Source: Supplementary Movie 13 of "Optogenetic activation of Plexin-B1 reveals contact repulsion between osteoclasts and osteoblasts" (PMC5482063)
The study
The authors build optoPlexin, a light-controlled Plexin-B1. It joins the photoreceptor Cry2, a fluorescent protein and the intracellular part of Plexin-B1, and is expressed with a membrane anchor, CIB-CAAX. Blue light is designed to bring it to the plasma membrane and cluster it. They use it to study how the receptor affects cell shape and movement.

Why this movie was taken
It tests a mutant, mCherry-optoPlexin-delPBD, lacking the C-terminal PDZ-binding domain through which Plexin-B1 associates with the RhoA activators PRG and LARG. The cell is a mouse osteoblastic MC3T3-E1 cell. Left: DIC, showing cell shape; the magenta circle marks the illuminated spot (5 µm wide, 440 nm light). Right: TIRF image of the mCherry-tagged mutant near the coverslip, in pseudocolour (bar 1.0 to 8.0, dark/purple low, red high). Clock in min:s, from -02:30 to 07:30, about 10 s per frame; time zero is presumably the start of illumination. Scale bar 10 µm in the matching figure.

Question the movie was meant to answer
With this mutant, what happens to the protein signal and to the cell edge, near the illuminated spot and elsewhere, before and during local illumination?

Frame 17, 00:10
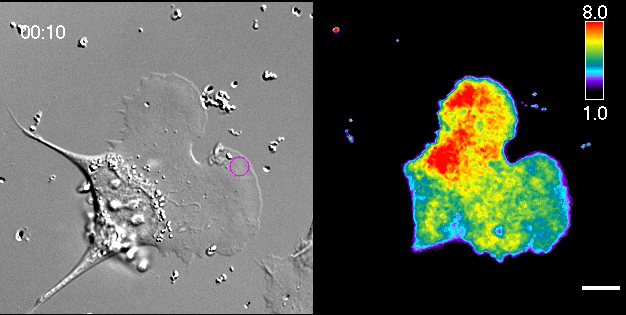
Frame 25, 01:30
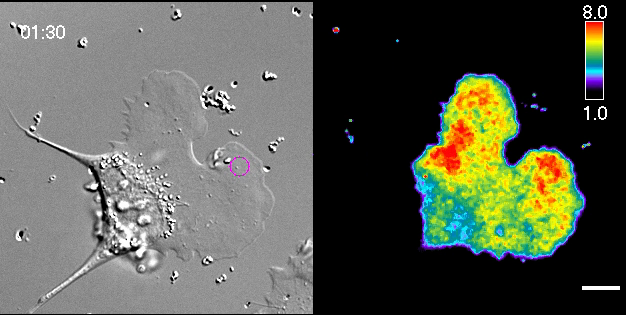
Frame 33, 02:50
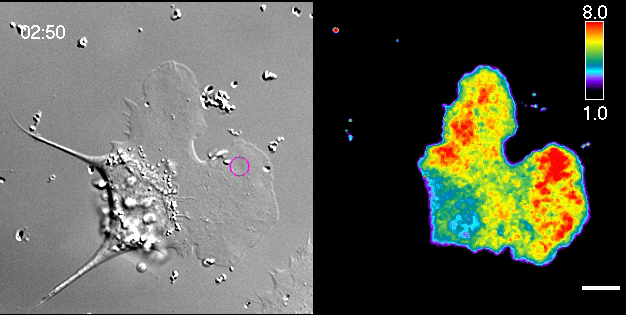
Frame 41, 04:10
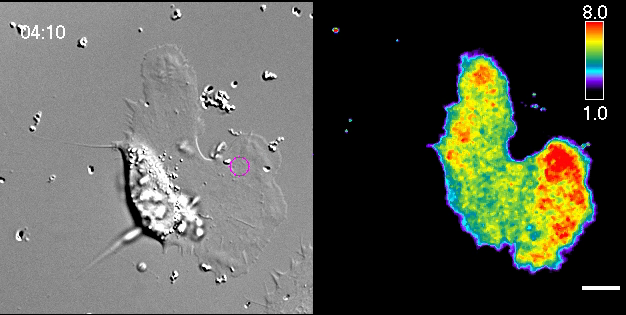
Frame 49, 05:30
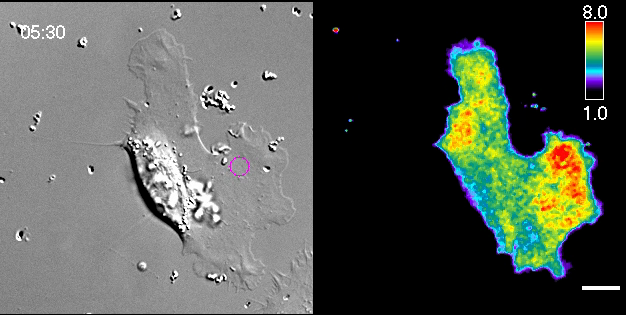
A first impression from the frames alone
The dominant front switches from the illuminated lobe to the unilluminated one. Before light the side lobe advances quickly while the upper lobe stalls. After several minutes of recruitment the order reverses: the upper lobe elongates by several µm per interval while the lit lobe becomes slower and ragged. There is no clear retraction, but slowed protrusion could be a partial effect, perhaps through the GAP domain the mutant probably keeps. Ordinary competition between two fronts, or tension changes after rear release, are equally possible. This would qualify the reading that the mutant does nothing to the edge.

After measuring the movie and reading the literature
Cell's leading lobe changes during mutant receptor illumination
In one bone-forming cell carrying a light-controlled but weakened receptor, an unlit lobe that had paused before the light came on resumed growing about two minutes into illumination while one face of the lit lobe slowed; there is no matched control to show that light caused it, and a second cell in the paper does not show it.

No available test can show that light caused the change: there is one delPBD movie, no Cry2-only local-light movie among those opened, and no unlit two-lobed cell at this time resolution. A second delPBD cell in the paper speaks against generality (Supp. Fig. 24): its lit front keeps advancing and no unlit front takes over. So the switch is seen in 1 of 2 delPBD cells.

In this cell the exchange of tip speed is real. The unlit upper tip beat the lit lobe's right face in 1 of 5 half-minute windows before light and in 9-10 of 15 afterwards, at four mask thresholds, and DIC kymographs agree. The right face falls from 3 µm/min to zero over about four minutes; the upper tip goes from 0.2 to about 3 µm/min.

Three things qualify the first reader. The upper lobe advanced at 2.7 µm/min until about 30 s before light and only then paused, so the pause did not need light. The lit lobe's top face continues at about 1 µm/min, with one late burst. And the lit lobe gains more TIRF area than the upper lobe in 11-14 of 15 windows, although at the highest usable threshold the upper lobe wins in the last two minutes and thin sheets escape the mask.

Rear release (03:40-04:20) comes too late to restart the upper lobe, but coincides with the lit edge turning ragged and its right face stopping.

My preferred reading is inference: two fronts pausing and advancing on their own, with a mechanical disturbance added. Evidence against it must be stated: the restart and the right-face slowdown both fall near two minutes after light, and the right face was not slowing before. Group means are also ambiguous. Area gain with delPBD is nominally below Cry2 (Fig. 5a) and there is slight beta-Pix depletion (Fig. 9f). But GAP-dead and ROCK-inhibited cells share the lower area gain, and PIP3 at the delPBD site is as high as in protrusions (Fig. 7e). A weak residual effect is possible, not shown, and the GAP domain is not specifically implicated.

The paper prints the elongated upper lobe in Fig. 4b without comment, and plots a single line across the lit lobe. Its sentence that distal protrusions failed wherever retraction failed fits poorly with this cell and with the RA cell of movie 17, two cells in all, given that enhancement of existing protrusions counts. Unlit growth alone is not proof of light action: in movie 11 the unlit tip grew before light.

Competing fronts in which the loser first slows are known in neutrophils (PMC10150694).

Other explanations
(1) Residual delPBD signalling (kept RasGAP or leftover coupling) weakens the lit front: about 18%. For: the timing; mean delPBD area gain in Fig. 5a nominally half of Cry2; nominal beta-Pix depletion about 0.3 of optoPlexin in Fig. 9f, not significantly different from Y-27632. Against: GAP-dead RA and ROCK-inhibited optoPlexin cells have a similar nominal area reduction; no RhoA activation (text); PIP3 index at the delPBD lit site about 1.26, as high as in distal protrusions (Fig. 7e); second cell keeps its lit front. (2) Rear release/tension as the trigger of the switch: about 10%. For: lit-edge raggedness and the right face stopping coincide with it. Against: the upper lobe restarts 80-110 s earlier and its slope does not change at release. (3) Light or Cry2-clustering effect independent of plexin: about 8%, untested. (4) Mask/bleaching artefact: about 4%; speeds hold at four thresholds and in DIC, although areas do depend on threshold late on.

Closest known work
PMC5482063 (source, opened): same cell; no retraction reported, tip-speed reversal not described. Nearest other paper: PMC10150694 (opened, passages): in neutrophils with competing fronts the losing front keeps moving more slowly before stalling and retracting, also without stimulation. Same: one front slows while the other goes on. Differs: obstacle-split neutrophils, many cells, competition resolved. PMC13279283 (opened, passages): long-range Rho-to-Rac activation, relevant only if Rho were activated, which is reported absent with delPBD. PMC4900667 and PMC10724141: abstracts only, seen in search. What is left as new: only the measured timing of one such exchange in one delPBD cell.

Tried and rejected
Drift rejected (≤0.2 px). Threshold artefact rejected for speeds (four thresholds, DIC), not for late areas. Rear release rejected as trigger of the upper restart, kept as possible cause of raggedness. Pre-light extrapolation: the lit right face was not decelerating before light (pre-light fits slightly positive), which goes against a pre-existing slowdown. S3 and S7 rejected as baselines (5 and 2 min sampling). Discarded: early fill values in the 'side top' trace, the S17 mask jump at 240 s, S11 late row-mask jumps. My earlier statements were narrowed: top-face 'speeding up again' is one burst on a steady 1 µm/min, and 'no beta-Pix response' is really a small, nominal depletion.

